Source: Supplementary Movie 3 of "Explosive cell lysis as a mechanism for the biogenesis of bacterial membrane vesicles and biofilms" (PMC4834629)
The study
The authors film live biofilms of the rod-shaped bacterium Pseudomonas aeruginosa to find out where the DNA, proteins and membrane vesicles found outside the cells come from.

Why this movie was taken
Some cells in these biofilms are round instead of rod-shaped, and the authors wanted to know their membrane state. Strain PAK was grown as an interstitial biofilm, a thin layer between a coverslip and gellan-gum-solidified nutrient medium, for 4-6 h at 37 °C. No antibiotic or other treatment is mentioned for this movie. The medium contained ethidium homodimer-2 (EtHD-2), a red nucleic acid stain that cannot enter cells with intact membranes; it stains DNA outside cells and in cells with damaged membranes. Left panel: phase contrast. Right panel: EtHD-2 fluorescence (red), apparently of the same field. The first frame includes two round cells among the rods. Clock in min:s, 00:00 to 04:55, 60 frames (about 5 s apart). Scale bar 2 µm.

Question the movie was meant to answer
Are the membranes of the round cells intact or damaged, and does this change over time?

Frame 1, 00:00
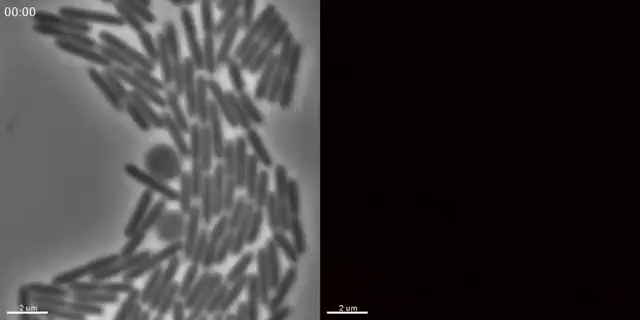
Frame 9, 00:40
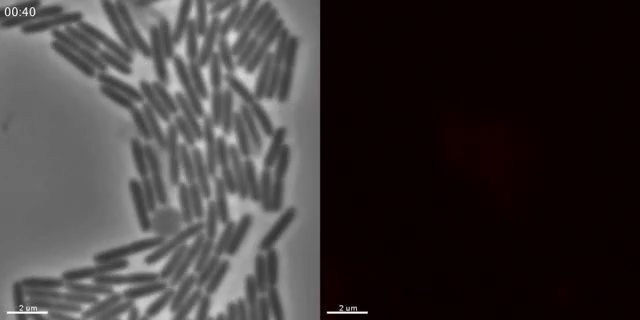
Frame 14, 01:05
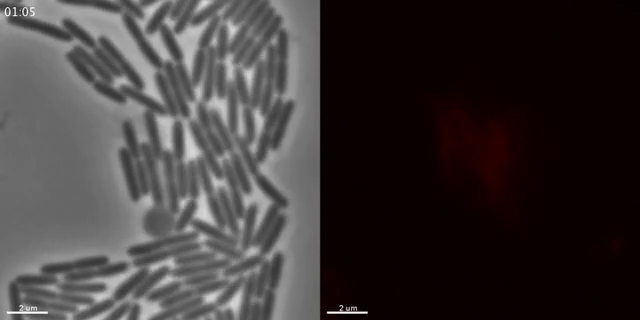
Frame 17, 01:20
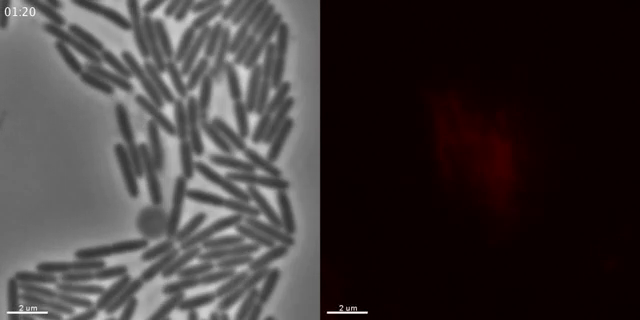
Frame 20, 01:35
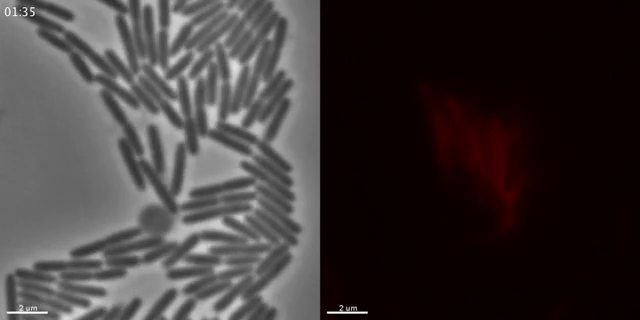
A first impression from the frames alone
A round cell with no dye filling vanishes within one frame interval and leaves stained DNA outside. Seen: the sphere is sharply outlined and dark at 00:25. It is gone at 00:30, leaving a weak grey haze. A diffuse EtHD-2 patch about 4 µm across, far wider than the cell, lies over the site by 00:40. No shrunken ghost and no stained, still-round stage is seen. Known: turgor needs a load-bearing wall, so a walled-off or wall-less sphere can rupture suddenly. Inference: this is explosive lysis, in which a membrane intact until the end fails and throws DNA out, rather than gradual permeabilisation. It happens with no reported drug, and it gives a direct source for extracellular DNA in the biofilm.

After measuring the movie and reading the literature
A round bacterium bursts and spills its DNA
One of two round Pseudomonas cells disappears between two pictures five seconds apart and leaves a growing cloud of stained DNA, having shown no dye inside up to the frame before, which is the explosive cell lysis that the paper itself reports.

Does a round Pseudomonas cell vanish within one frame without first filling with dye, and is that explosive lysis? For one of the two round cells here, yes, within limits set by 5 s frames and compressed video.

Faster imaging, raw data and a lys-mutant movie were not available. Two results press against the strict claim. A weak red trace appears in frame 6, before the sphere is lost in phase; it exceeds the 99th percentile of 144 other sites. And Fig. 4a shows a still-round PAO1 cell in a submerged biofilm with faint cell-shaped TOTO-1 stain before it explodes. So dye exclusion until the burst should not be extended to all round cells.

In this movie the sphere, about 1.7 µm across, is dark through frame 6 and missing in frame 7, leaving a haze among sharp neighbours. Red at its site equals background in all five earlier frames, while the same measurement finds a stained patch in the corner. Net red is then 5, 13 and 48 thousand in frames 6-8, reaching 1006 thousand at frame 60. The frame 6 trace resembles the later cloud (0.74) more than the sphere (0.20), so I infer that red was exposed after phase, or that compression leaked signal between frames. The second round cell is darker than its surroundings in 19 of 19 sampled frames.

Four of five other movies opened contain bursts, five in all and all abrupt. Only Movie 1 adds a DNA stain; its round cell is no brighter than its ring for two frames, then bright. Movie 5 shows a 13% fall in GFP at the round stage, then near-complete loss; a small early leak is one reading among several. Movie 2 shows a round cell that persists. Movie 6 could not be opened.

The burst and the DNA release are seen. A membrane intact to the last instant, and the endolysin as the cause in this cell, are untested here. The paper's mutant data support Lys at population level. No drug is mentioned, but imaging light raised the explosion rate about fivefold, so this cell was not necessarily unstressed.

The legend of this movie states the finding almost word for word, and the text reports 150 events. A later paper adds the holins. The first reader was right, but this is the authors' own result, so it scores low.

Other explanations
1. Permeabilisation before the burst. Detectable and lasting over 10 s: about 3%; frames 1-5 are flat and Movie 1 agrees. A leak shorter than about 5-10 s, or below 1 grey level: about 15%. For: frame 6 red, Fig. 4a, 13% GFP dip. Against: frame 6 red is cloud-shaped, not sphere-shaped (0.74 against 0.20).
2. Sphere moves out of focus and DNA comes from another cell: about 1%. Against: neighbours stay sharp, a haze remains, stain starts at the site, and no other lysing cell was seen there.
3. Codec or display artefact: under 1% for the burst, though codec blocks do distort red in frames 6-9.
4. Light-induced lysis: compatible with the best explanation, plausible for this event, not testable in one movie.

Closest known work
PMC4834629 (source, opened): same movie, same event, same interpretation. Nothing is left as new except a finer statement of time and sensitivity limits. PMC8131026 (opened): Hynen et al. 2021, same stain and interstitial biofilms; shows holins AlpB, CidA and Hol contribute to Lys-mediated eDNA release; in the passages read it counts release sites and does not time dye entry in round cells. PMC3466280 (passages opened): eDNA through pyocyanin/H2O2-mediated lysis in batch culture; no round-cell burst in the passages read. PMC5007472 and PMC6482146: search listing only, not opened.

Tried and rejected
Template tracking failed after the burst and lost the second sphere; its late red values (over 100 at frames 56-60) were false and replaced by hand-guided, locally refined centres. Threshold area of the sphere was too unstable to test shrinkage. Half-maximum bounding extents in frames 8-10 included distant specks and were discarded. Frame 6 red as dye filling was tested by shape and not favoured. A pale double rod in frame 8 has no red above background and was not pursued. Movie 6 could not be opened.

